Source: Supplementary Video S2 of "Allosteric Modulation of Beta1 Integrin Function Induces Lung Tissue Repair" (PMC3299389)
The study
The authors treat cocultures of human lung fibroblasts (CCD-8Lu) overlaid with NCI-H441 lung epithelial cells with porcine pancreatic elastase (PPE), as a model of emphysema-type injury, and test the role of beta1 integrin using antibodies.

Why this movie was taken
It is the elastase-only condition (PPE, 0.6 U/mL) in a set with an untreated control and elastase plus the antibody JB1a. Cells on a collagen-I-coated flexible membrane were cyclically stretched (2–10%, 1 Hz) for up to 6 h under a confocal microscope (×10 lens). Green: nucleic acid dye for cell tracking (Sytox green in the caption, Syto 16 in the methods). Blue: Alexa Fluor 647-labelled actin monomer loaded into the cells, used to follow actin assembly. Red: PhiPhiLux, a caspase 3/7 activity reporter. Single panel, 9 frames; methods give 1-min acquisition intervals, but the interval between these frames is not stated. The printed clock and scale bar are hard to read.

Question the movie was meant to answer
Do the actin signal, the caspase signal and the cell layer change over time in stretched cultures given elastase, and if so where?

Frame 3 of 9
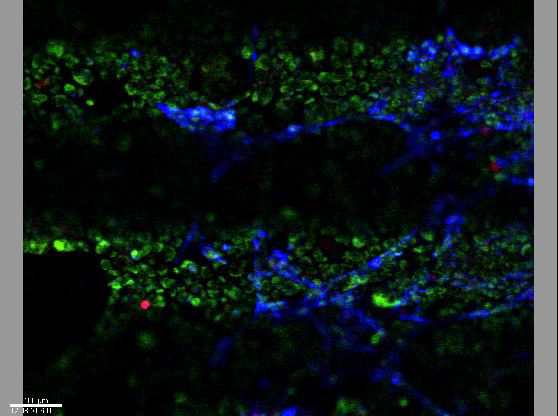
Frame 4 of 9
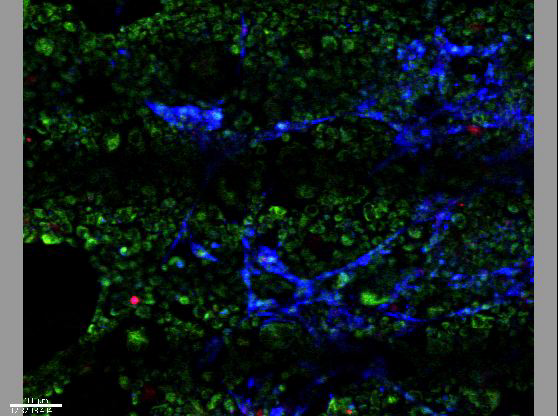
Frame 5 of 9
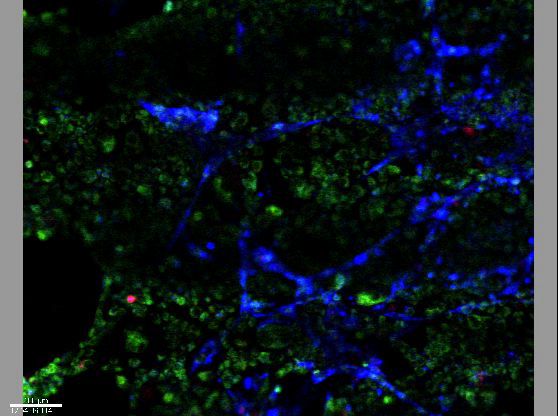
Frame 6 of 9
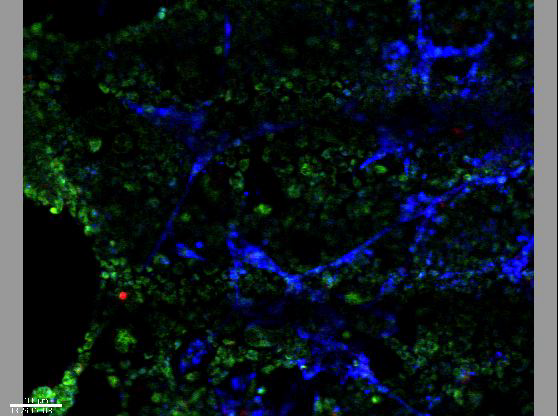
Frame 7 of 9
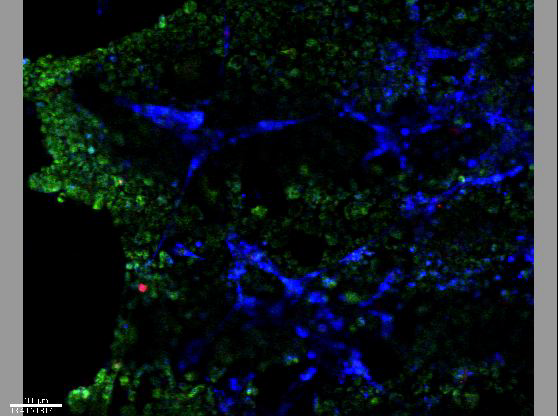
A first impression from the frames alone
The epithelial sheet retracts like a film dewetting: still, then slow, then a sudden jump with a growing rim. The margins hold to frame 3, recede slightly in frames 4-5, jump several cell widths at frame 6, then retract on several sides into a thick crowded rim in frames 7-8. Steady proteolysis might be expected to free the edge gradually. An abrupt onset suggests a threshold at which tension carried by junctions exceeds matrix anchorage. In other epithelia, active dewetting arises from this competition between contractility and adhesion. Elastase lowering anchorage under stretch would be a plausible way across the threshold, but the movie cannot separate enzyme from stretch, and uneven frame spacing could exaggerate the jump.

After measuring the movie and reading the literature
Elastase-treated lung cell layer retracts late, then faster
In the one elastase movie available, the edges of a stretched lung cell layer barely moved at first, then pulled back about 6 to 12 times faster in the second half and thickened at the margin; whether elastase or stretch caused it is untested, and the antibody-treated movie also opened holes.

Cause and mechanism cannot be tested here: there is one elastase movie, one field, and no static or myosin-inhibited culture. What can be seen is that the layer retracts late and faster, in three of three margins measured.

The damaged clock gives intervals of about 25, 22, 13.5, 22, 32, 16 and 35 minutes, and fibroblast landmarks show the field sliding about 28 px left between frames 3 and 6. The first reader's jump at frame 6 therefore follows a long interval and is mixed with drift. With both corrected, the right edge of the main gap moves at 0.08-0.16 px/min over frames 1-5 and 0.85-0.99 over frames 5-8, a 6- to 12-fold rise. The rise is not unbroken: two of three rows, and the gap area, slow in the last interval. Constant speed fits poorly, but a sharp onset and a smooth exponential fit equally well, so no threshold is shown.

The tissue itself moves. One caspase-positive cell travels about 60 px inward relative to the landmarks, and its distance from the edge falls from about 36-42 to about 20 px. One cell is thin evidence, but it favours compaction over shedding. A rim builds from frame 6 and is strong in frame 8, though focus contributes.

A tensed, cohesive layer losing anchorage is the best reading at about even odds. Passive folding under stretch and local pulling by fibroblasts stay open; left and central fibroblasts do change shape late. Elastase specificity is not supported: the full sequence appears in none of the two other movies, but the JB1a movie opens holes and strands, and the control is patchy from the start. JB1a coverage levels off after about 106 minutes, an unreplicated contrast.

The paper uses the movies for actin and caspase and mentions detachment-induced apoptosis. Figure 12 prints the receded margin without comment. Its impedance curve under elastase falls steadily, against an abrupt transition. The nearest opened work describes contractile sheets opening holes at growing speed and dewetting. Protease de-adhesion of single cells already has a sigmoidal lag, and elastase is known to break up lung epithelium. Only the setting is new. The original 1-min series with replicate fields and matched untreated gaps would decide it.

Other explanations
1. Uneven sampling and drift: explain the apparent step at frame 6 (32-min interval, 12 px drift; raw edge at y=290 moves 74 to 71 while corrected moves 89.5 to 99), but not the 6- to 12-fold rise, which survives both corrections. Under 5% as full explanation.
2. Passive peeling or folding of a detached layer under 1 Hz stretch: about 25%. For: loose left flank, thick crowded rim. Against: smooth curved margins. Not excluded.
3. Fibroblasts pulling the layer: about 20%. Against: right-hand landmarks shift less than about 5 px after frame 6 while the edge moves over 60 px. For: the upper-left and lower-centre fibroblasts change shape by eye in frames 7-8, and some landmark matches fall to 0.60-0.75 in frame 8, so local pulling remains open.
4. Cell death or shedding at the edge: about 5%. Against: the marked cell moves inward; few red cells.
5. Focus or bleaching: mean green falls 56 to 26 by frame 3 and dark bands move. Under 5% for the margin, since the gap is near zero and landmarks stay; it does limit rim and coverage values.

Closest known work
Nearest: PMC10008632 (opened in passages). Contractile smooth muscle sheets open holes at progressively increasing velocity and condense, modelled as fracture plus active dewetting. Same: hole growth, acceleration, condensation. Differs: muscle cells, no protease or stretch. Left as new: only the setting (stretched, elastase-treated lung coculture), in one movie. It cites Douezan 2012 and Perez-Gonzalez 2019 on dewetting and active wetting; neither opened.
PMC4157833 (opened in passages): trypsin de-adhesion of single fibroblasts is sigmoidal and contractility-dependent, on a scale of seconds. A lag is thus expected of proteolysis against tension; the first reader's expectation of gradual release is unsafe.
PMC5067913 (opened in passages): neutrophil elastase on lung epithelium over 6 h cleaves E-cadherin, cells round up, gaps form. Differs: cells separate, no cohesive rim, no stretch.
PMC3929719 and PMC6398478 (search results only): stretch-induced alveolar cell detachment; epithelial detachment by contractile stress.

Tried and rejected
Landmark registration failed on a library argument and was replaced by template matching. The first gap segmentation crashed and was rerun. Low-green coverage as a control comparison is unusable for the control (0.45-0.66 without trend). Upper-gap values at x=105 failed and are dropped. The 12 px cell-to-edge distance in my first draft used the wrong row and is replaced by about 20 px. The claim of no rim before frame 8 is withdrawn; it builds from frame 6. No micrometre scale: label unreadable. Searches found no open copy of the active-wetting papers.

